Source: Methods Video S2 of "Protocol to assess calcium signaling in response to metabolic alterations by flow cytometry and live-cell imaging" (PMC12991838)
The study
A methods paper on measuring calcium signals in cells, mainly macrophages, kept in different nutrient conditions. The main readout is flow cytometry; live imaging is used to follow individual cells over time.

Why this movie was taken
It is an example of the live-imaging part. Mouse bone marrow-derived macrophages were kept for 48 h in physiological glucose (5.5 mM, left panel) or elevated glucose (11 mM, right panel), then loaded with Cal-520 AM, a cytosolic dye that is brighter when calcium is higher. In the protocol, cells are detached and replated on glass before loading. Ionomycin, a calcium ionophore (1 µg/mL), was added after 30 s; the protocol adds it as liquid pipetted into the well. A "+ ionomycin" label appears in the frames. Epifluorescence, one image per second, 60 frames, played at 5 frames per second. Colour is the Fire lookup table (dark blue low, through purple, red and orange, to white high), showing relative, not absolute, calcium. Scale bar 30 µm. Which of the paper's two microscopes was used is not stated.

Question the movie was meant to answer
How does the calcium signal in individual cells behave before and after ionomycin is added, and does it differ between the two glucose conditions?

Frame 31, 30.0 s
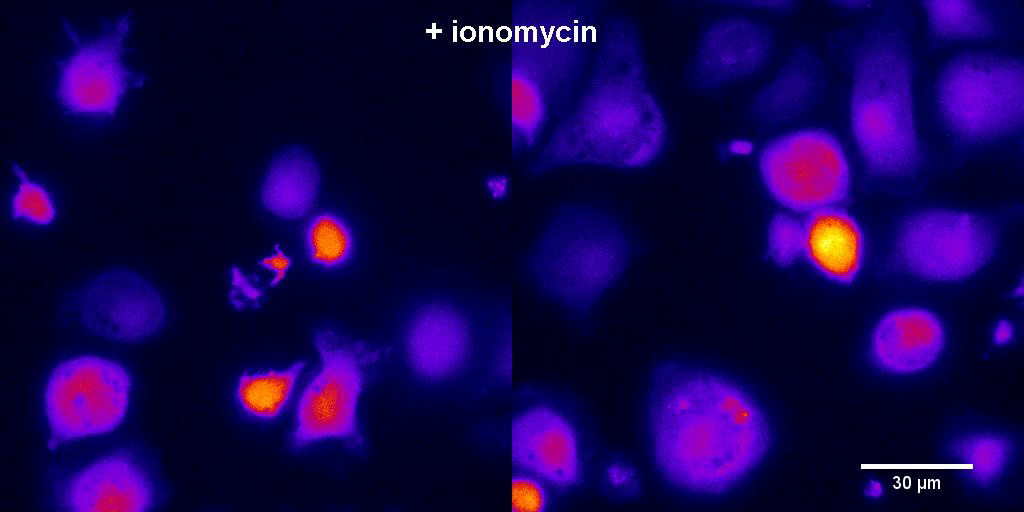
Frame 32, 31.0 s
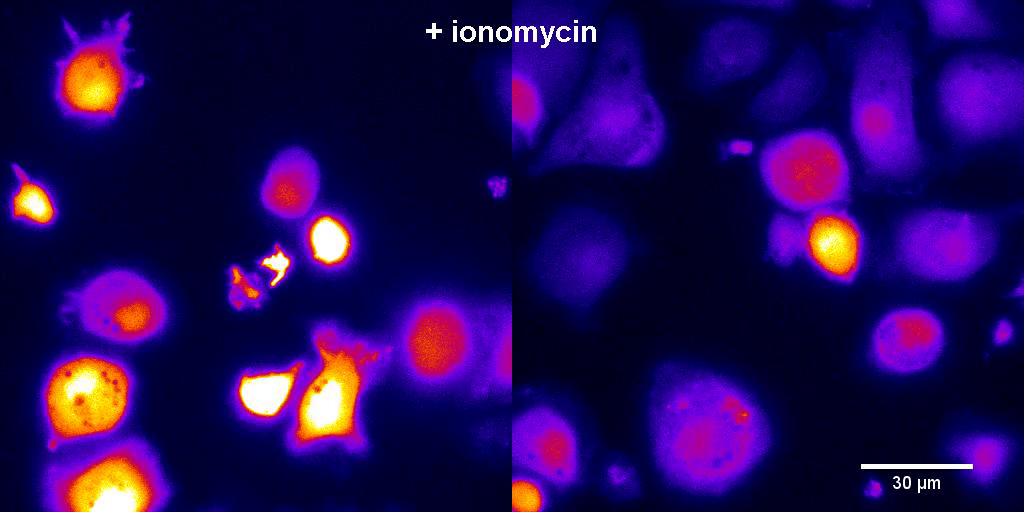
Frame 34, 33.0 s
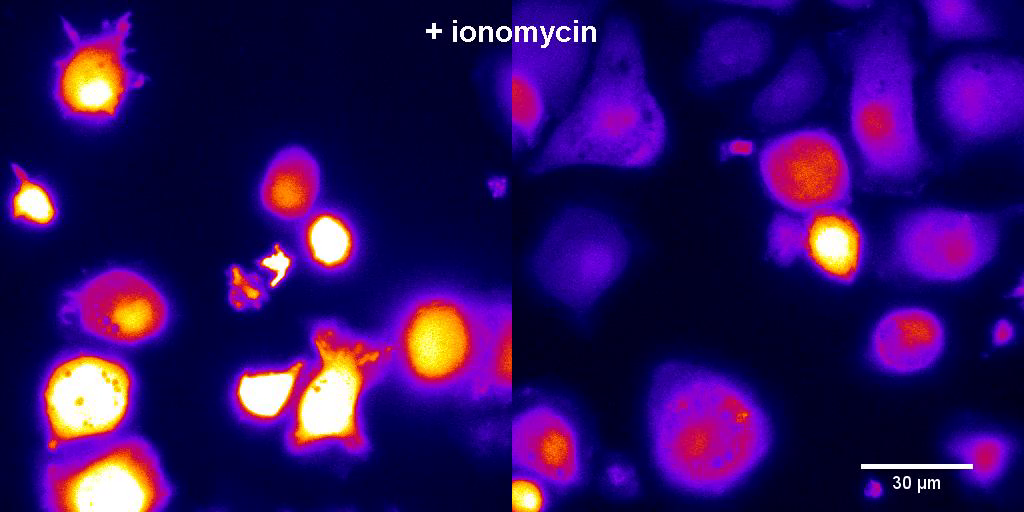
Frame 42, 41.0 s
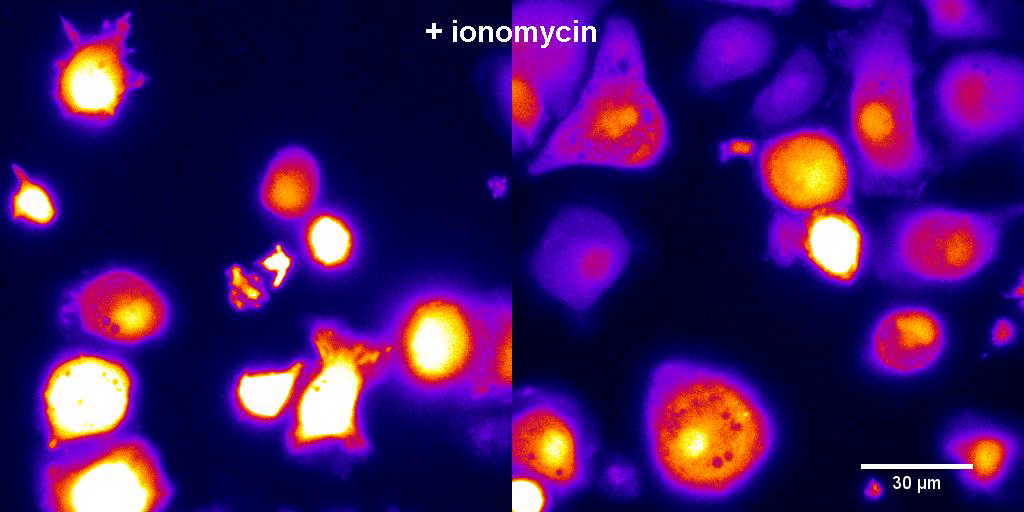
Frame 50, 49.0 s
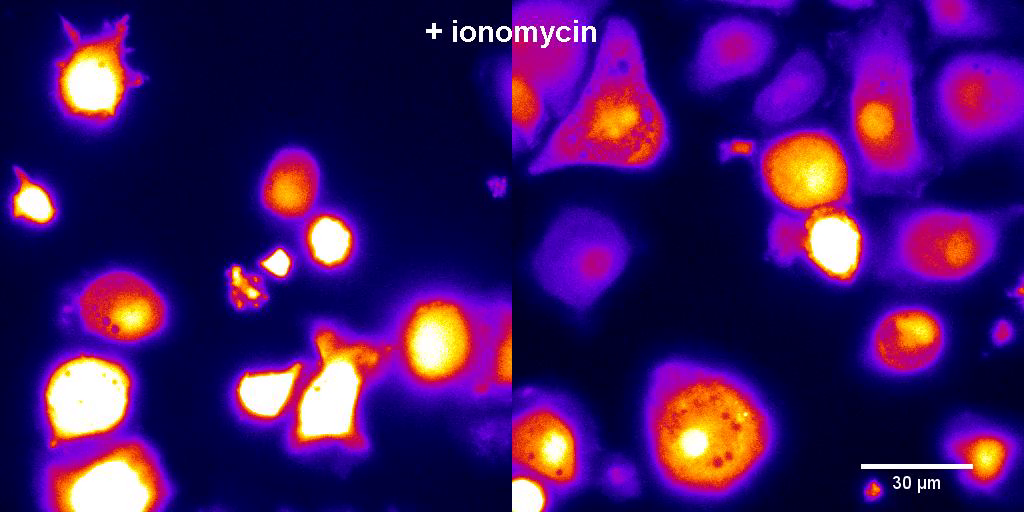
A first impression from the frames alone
The 11 mM macrophages start rising first but climb over many seconds, whereas the 5.5 mM cells jump within about a second. Seen: 11 mM cells begin a faint rise at 28-29 s and some are still gaining at 59 s. The 5.5 mM cells stay nearly flat until 30 s, jump at 31 s and mostly level off by about 41 s. An earlier onset with a slower slope is not a simple delay. Inference: the ER stores could be less full, calcium entry could be weaker or buffering stronger in high glucose, or the drug could simply have mixed more slowly in that well. A companion study cited in the notes reports reduced ionomycin responses in 11 mM, but slow kinetics in single cells would be a further feature. One field per condition cannot separate biology from delivery.

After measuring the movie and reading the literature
Slow calcium rise may reflect uneven drug delivery
In this movie all 20 measured regions from the high-glucose field brighten more slowly after ionomycin than all 13 from the normal-glucose field, but an abrupt focus change suggests the wells were disturbed about eight seconds apart, so uneven hand pipetting is a likelier, though unproven, cause than glucose.

Ionomycin carries calcium across membranes. How fast a cell then brightens depends on its calcium stores, on calcium entry and on how fast the drug arrives. The first reader saw that macrophages kept in 11 mM glucose start slightly early but climb slowly, while those in 5.5 mM jump. That description holds for this one pair of fields.

In pixels that never approach the display limit, all 20 regions at 11 mM reach half-maximum later (32.6-41.0 s) than all 13 at 5.5 mM (30.8-31.5 s), and their steepest slopes are about eight times lower without overlap. The result persists in 11 and 10 large regions away from the borders. The 20-80% rise times, 9.1 against 2.4 s, do overlap, because some 5.5 mM regions have a slow later phase. Seventeen of 20 high-glucose regions start before any normal-glucose region, but this is a faint foot: by 10% of amplitude the order has reversed.

What causes this is untested. There is no tracer of the drug and only one well per condition. The argument that an early start is "not a simple delay" needs both wells to share one clock, and they probably do not. All 11 large high-glucose regions jump into sharper focus at 22 s, seven seconds before the label; 8 of 9 normal-glucose regions do so only at 30 s. Rising calcium is a poor explanation for that second jump: a larger calcium rise in the other panel left texture unchanged. The halo around the normal-glucose cells hardly changed, however, so the second jump is less certain. If the jumps mark the pipette or liquid arriving, which I infer, the high-glucose cells respond after 6-8 s and the others within about a second. The early panel becomes the late one, as a slow, dilute front would produce. The protocol adds drug by hand and describes no stirring.

In vortexed tubes, the paper's flow curves climb together and separate later. That test is imperfect, since handling hides the first seconds. The companion paper reports smaller ionomycin responses in high glucose and attributes them to depleted ER stores. That is amplitude; its supplementary curves were not viewable.

Against delivery: no consistent sweep of the drug crosses the field, although early times show a weak trend, and five of 20 traces depart from a common ramp. The other movie, a glucose stimulus, cannot test this.

I put unequal delivery at about 70% and a direct effect of glucose on rise speed at about 20%. This side-by-side movie should not be read for kinetics.

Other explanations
1. Glucose itself slows the rise (emptier stores, weaker entry, stronger buffering), about 20% as the main cause. For: 20 of 20 regions slower; the companion paper reports smaller ionomycin responses at 11 mM; 5 of 20 traces depart from a shared ramp. Against: the companion result is amplitude; Fig. 2C initial rises match. Not decisive: one exemplary experiment, and handling hides the first seconds.
2. Mixture: delivery sets timing, glucose lowers amplitude. Compatible with the 70%; the amplitude part cannot be tested here because the left panel clips.
3. Saturation or colour display, <3%: difference persists in pixels never above 225.
4. Focus change makes the 28-30 s foot, <5%: it is measured against frames 25-28, after the step. Focus does explain the small 22-24 s brightening (texture x1.37, intensity x1.06, 11 of 11).
5. Crowding, dye loading or temperature differences between wells, about 5%: not testable.

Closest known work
Nearest: PMC12616019 (opened in passages). Same group, cells, dye, dose and glucose levels; reduced ionomycin response at 11 mM, impaired signalling also without external calcium, attributed to ER depletion. Its methods describe ionomycin imaging at 1 frame/s with four cells per image. Left as new: rise time and onset in single cells. Its figures and supplements could not be viewed and may plot such curves, so newness is unproven.
PMC12292806 (opened in passages): high glucose alters ionomycin-releasable stores in Jurkat T cells; amplitude, not rise time.
PMC12776400 (opened in passages): preprint model, weak pipette jets leave gradients that bias readouts; same kind of artefact, no calcium imaging.
PMC12338662 (opened): ionomycin in endothelial cells over an hour; not relevant to rise time.
Searches found nothing closer.

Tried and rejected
Saturation as sole cause: rejected with never-clipped pixels. Drift: <=0.2 px. Drug sweep across the field: weak and inconsistent. "Shared ramp" as support for delivery: demoted to neutral, 15 of 20 traces. Non-overlap of rise times: withdrawn; only half-times and slopes are separate. Calcium as the cause of the sharpening: disfavoured by the control in a check. Cell-free background: small steps of opposite sign near frames 23-25 in both panels, possibly compression or light, not used. mmc1: only a positive control for fast rises. A failed script and an empty one were rerun.

